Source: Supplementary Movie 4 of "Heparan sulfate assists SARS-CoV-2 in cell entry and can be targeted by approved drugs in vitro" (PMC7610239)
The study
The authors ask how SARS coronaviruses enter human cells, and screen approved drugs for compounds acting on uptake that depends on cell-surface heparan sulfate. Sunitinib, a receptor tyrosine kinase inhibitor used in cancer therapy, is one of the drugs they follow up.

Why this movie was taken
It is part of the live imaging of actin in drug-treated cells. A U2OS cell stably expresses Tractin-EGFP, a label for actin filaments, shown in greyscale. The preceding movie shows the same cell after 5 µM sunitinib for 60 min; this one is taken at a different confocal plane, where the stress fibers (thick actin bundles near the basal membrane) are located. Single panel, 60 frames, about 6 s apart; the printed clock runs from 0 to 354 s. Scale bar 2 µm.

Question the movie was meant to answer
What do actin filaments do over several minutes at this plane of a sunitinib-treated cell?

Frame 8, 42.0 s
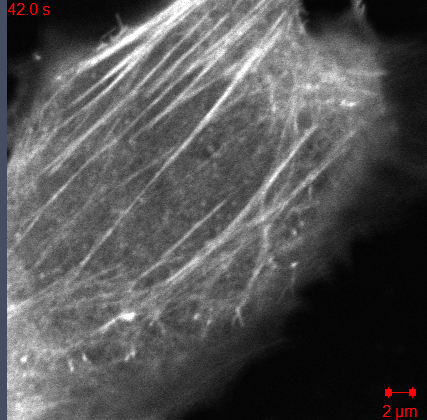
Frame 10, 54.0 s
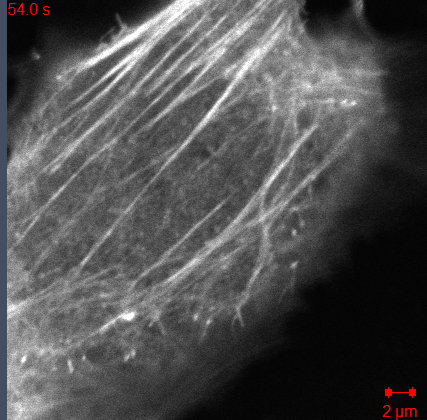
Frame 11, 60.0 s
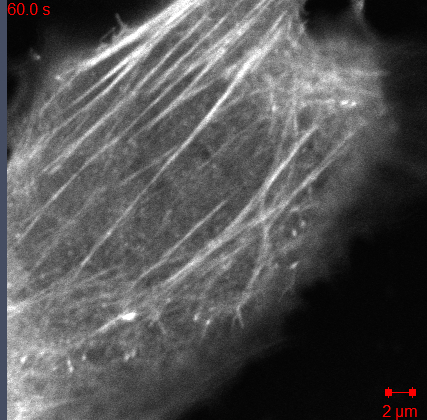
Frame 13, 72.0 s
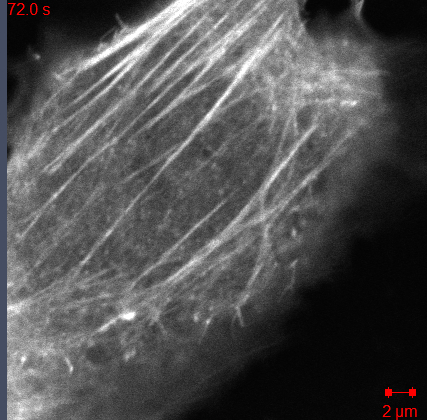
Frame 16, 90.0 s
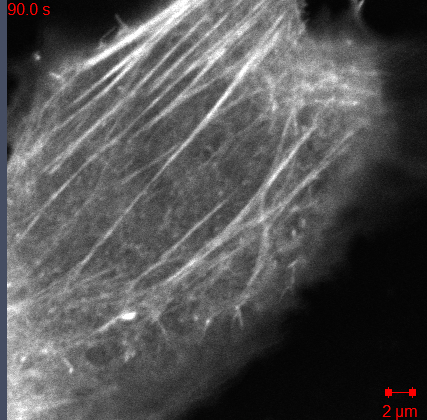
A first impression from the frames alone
A pocket becomes more distinct, gains an almost complete actin rim joined to a stress-fiber tip, then deforms. Frames: the pocket is a small dim patch at 0-42 s and a larger, clearer one by 72-126 s. It weakens near 150-162 s, gains a cap by 210-228 s, and has a smooth, nearly closed rim running into the fiber tip at 282-318 s. By 342-354 s the outline is notched and uneven. It stays at one site. Inference: actin may be assembling on a vacuole, swollen endosome or macropinosome, or the fiber may be pulling on a cortical opening. Established: sunitinib is a weak base that accumulates in lysosomes, so a swollen acidic compartment is worth considering. A stalled, actin-coated compartment would bear directly on the uptake question; nothing here shows its contents.

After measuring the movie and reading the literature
Actin gathers around a persistent dark pocket
In one drug-treated human cell, a dark hole about 1.5 micrometres wide in the actin network, present from the start, gained a bright, mostly closed actin border beside a stress-fibre end over about six minutes, and a second hole gained a partial border late in the same film; what the holes contain, and whether the drug or a small focus change is involved, is untested.

The tests that would settle this, a membrane marker, a z-stack, an independent focus record and matched vehicle controls, do not exist in these files. What follows is one cell in one movie, with two pockets.

In a sunitinib-treated U2OS cell, a dark, actin-poor pocket lies at the outer end of a stress fibre. It is there in frame 1 and remains to frame 60, with its centre shifting by up to about 0.7 µm. Its area rises from about 1.6 to 2.2 µm² by frames 26-45, then falls to about 1.8 µm². The left border is largely a fibre already present. The cap strengthens after about 150 s, the upper right after about 180 s, and the lower right, against the fibre tip, mainly in the last minute after an earlier transient rise. Rim coverage goes from 0.30 of angles to 0.63 in frames 46-55, then 0.50 as the outline becomes notched. The apparent fading at 150-162 s follows brightening of the lobe.

Several measurements count against a strong reading. The overall rim gain is 6.3 or 10.3 levels depending on the centre, against a 95th percentile of 7.9 at random sites. The rim correlates with image sharpness (r=-0.66 raw, -0.30 detrended) and with haze (0.48-0.54 detrended). Against a focus explanation, the adjacent fibre keeps its width, and the rim follows time more than haze, but slow focal drift is itself a trend in time. Drift in the plane, splicing and bleaching do not explain it.

Of 15 dark blobs detected in this movie, only this pocket and a second at lower left show the largest gains. The second gains a strong lower arc from frame 49. That supports a local process, although shared late timing also fits a focus change. All five other movies were opened; neither detector was usable as a control. An untreated cell has other actin rings and ruffles, so actin rings as such are not specific to the drug.

The best explanation, about even odds, is actin gathering around a probably vesicular body. A membrane, acidity, stalling and pulling are untested. A focal shift and a gap in the mesh remain live rivals.

The source paper does not mention the pockets in what I read or viewed; it says polymerisation was not seen at this plane. Actin-coated macropinosomes and basal actin shells are known, so this is at most a modest new case of a known kind.

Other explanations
1. Small focal change, or the body moving in z (about 25%). For: rim against image-gradient energy r=-0.66 raw, -0.30 detrended; rim against lobe haze 0.49 raw, 0.48 detrended; rim against nuclear-area haze 0.54 detrended; both pockets gain rims late (raw r=0.48); central pocket depth falls (contrast 0.37 to about 0.30). Fibre widths drift in some fibres (0.40 to 0.34, 0.63 to 0.70 µm). Against: the adjacent fibre keeps its width (0.40-0.42 µm); in a joint fit the rim follows time (beta 0.88) more than haze (0.15), though time and slow focus drift cannot be separated; detrended rims of the two pockets correlate weakly (0.14). A sub-micrometre shift is not excluded.
2. Opening in cortical mesh bounded by fibres, no compartment (about 20%). For: the left border is a fibre; gaps between fibres are common in every movie; dark gaps occur in control cells (Fig. S3c). Against: round outline and new curved arcs not aligned with fibres.
3. Bleaching, splice, field drift (under 5%). No jump or steady intensity loss, drift under 1 px, and the rim rises.
4. Sunitinib-swollen acidic compartment: one possible identity within the best explanation. Sunitinib-filled LAMP1-positive giant lysosomes exist in liver cancer lines; no pre-drug view or marker here.

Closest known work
Nearest: PMC8590015 (opened in passages): nascent macropinosomes coated by dense actin with gaps, squeezed, then uncoated. Same: actin-bordered round body with gaps and deformation. Differs: coat early and shed, vesicles identified, RPE1 cells, no sunitinib in the passages read.
PMC5483015 (opened in passages): hollow actin shell, mean diameter 1.18 µm with examples near 2 µm, around an endosomal compartment in the basal cortex; an actin burst of minutes before disassembly. Same: size, basal position, minute-scale actin gain. Differs: MCF-10A, absent after EMT-like treatment, membrane dye and IQGAP1 shown.
PMC4262459 (opened in passages): sunitinib in giant LAMP1-positive lysosomes of liver cancer lines at 12 µM; no actin rim in the passages read.
PMC4359223 (abstract opening only): sunitinib in lysosomes as a weak base. PMC11377567 (abstract opening only): actin remodelling in the response to damaged lysosomes.
Left as new: only that such a late partial rim was seen at 2 pockets of 1 sunitinib-treated U2OS cell. Searches covered titles and abstracts of open papers and found no actin-rimmed sunitinib vacuole.

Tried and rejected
Threshold area leaked after frame 26 and was also wrong in frame 1; replaced by radial edges. A strict pocket detector found none in the main movie, missing the known pocket, so its counts are not used. A looser detector found the target but also 14-24 hits per window in this movie and 4-50 in the others, mostly gaps between fibres, and the pocket was not among its top hits; no enrichment or absence claim is made. The movie 3 overlay shows no recognisable pocket, but plane and time differ. The fading at 150-162 s was rejected as a pocket event. The 'central' fibre-width trace was unreliable. Spearman p values on overlapping averages are not used.

